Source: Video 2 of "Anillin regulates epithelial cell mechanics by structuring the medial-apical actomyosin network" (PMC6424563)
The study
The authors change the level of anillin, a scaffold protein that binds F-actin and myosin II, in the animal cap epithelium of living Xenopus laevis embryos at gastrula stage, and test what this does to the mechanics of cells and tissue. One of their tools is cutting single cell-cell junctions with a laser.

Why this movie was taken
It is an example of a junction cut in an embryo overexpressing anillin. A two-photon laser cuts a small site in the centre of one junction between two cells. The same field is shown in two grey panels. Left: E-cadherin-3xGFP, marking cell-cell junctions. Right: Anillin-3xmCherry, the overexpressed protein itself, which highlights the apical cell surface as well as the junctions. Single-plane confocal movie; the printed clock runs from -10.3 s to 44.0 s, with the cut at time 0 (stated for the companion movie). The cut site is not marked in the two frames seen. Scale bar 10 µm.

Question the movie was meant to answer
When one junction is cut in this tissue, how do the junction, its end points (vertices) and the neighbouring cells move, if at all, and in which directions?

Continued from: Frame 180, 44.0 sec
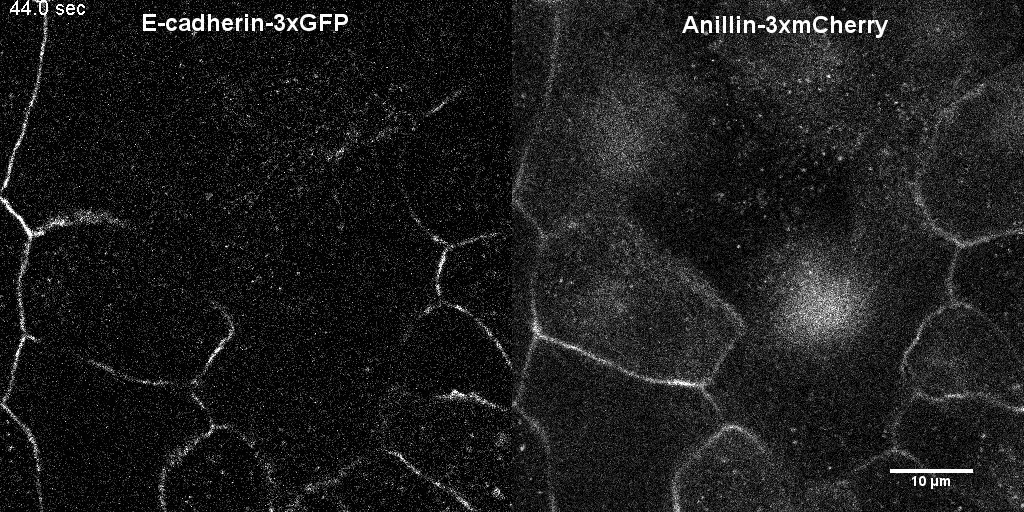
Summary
In this epithelium, junctional actomyosin belts and medial-apical networks pull on E-cadherin contacts, and neighbouring cells and drag resist. Anillin, which binds F-actin and myosin II, sits on both. The sheet was balanced and quiet from -10.3 to -5.2 s, then unreadable from -3.9 to -1.3 s around laser delivery. By 0.0 s E-cadherin was interrupted near the middle of the border between the large central cell and its upper-left neighbour, and anillin was depleted there. The break opened to 3-4 µm by 7.8 s while the end vertices stayed about 15 µm apart. The stumps then forked and unzipped toward both ends, and the two cells separated sideways, leaving an anillin-poor patch about 10 µm across at 15.5 s, 13-14 µm at 22.0 s and roughly 20 µm at 37.5 s. The opening reached the lower vertex at 14.2-15.5 s; the upper vertex held until about 25-27 s, and the loss then extended along the rounded cell's border. By 44.0 s the trackable parts were nearly still and no anillin ring had formed. Focus shifts make late distances approximate.

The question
The movie answers it partly. The junction breaks, and its two cells move apart, mainly perpendicular to the junction (0.0, 7.8, 15.5 and 29.7 s). Its vertices separate by at most about 0.5 µm through 14.2 s. After they are lost, the edges of the two end cells part by only about 2 µm along the old line by 44 s, against about 20 µm sideways. Surrounding vertices mostly move about 1 µm or less. This fits medial-apical pull across the junction outweighing tension along it. The companion recording, with one example per condition, gives a comparison: control vertices parted by about 0.8 µm by 15.5 s and 6 µm by 44 s, anillin-depleted ones by about 7 µm by 15.5 s, and overexpressing ones stayed within about 0.5 µm through 36 s. So reduced end-to-end separation fits extra anillin, but the first 15 s here barely differ from that control, and its stumps also shortened. The earliest recoil may fall in the blind frames, one plane cannot separate a gap from edges leaving focus, and single examples cannot settle the cause.

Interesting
1. The two ends of the junction resist differently. The lower corner gives way within 1.3 s, whereas the upper one holds for about 8 s after the fork reaches it. Vertices may briefly arrest a tear until load accumulates. Moderately sure, since focus can mimic E-cadherin loss, though neither step coincides with a clear focus change. Test with rapid z-stacks, a membrane label and a tricellular marker such as angulin-1, with and without myosin inhibition.

2. The rounded cell's bowed border becomes a straight anillin-bearing edge after 29.7 s, with faint parallel striations at 37.5 s. Neighbours may be stretching its surviving cortex, or it may be assembling a cable. The straightening is fairly secure; its cause is uncertain. Test by imaging F-actin and myosin II, then cutting that edge.

3. No anillin ring surrounds the patch by 44.0 s. In early Xenopus embryos, laser wounds to a cell are closed by a contractile ring of F-actin and myosin-2 (PMC10918254), so closure may simply come later here, or strong apical pull may oppose it. Low confidence. Test with longer z-stack movies using active-RhoA and calcium reporters at normal and raised anillin.

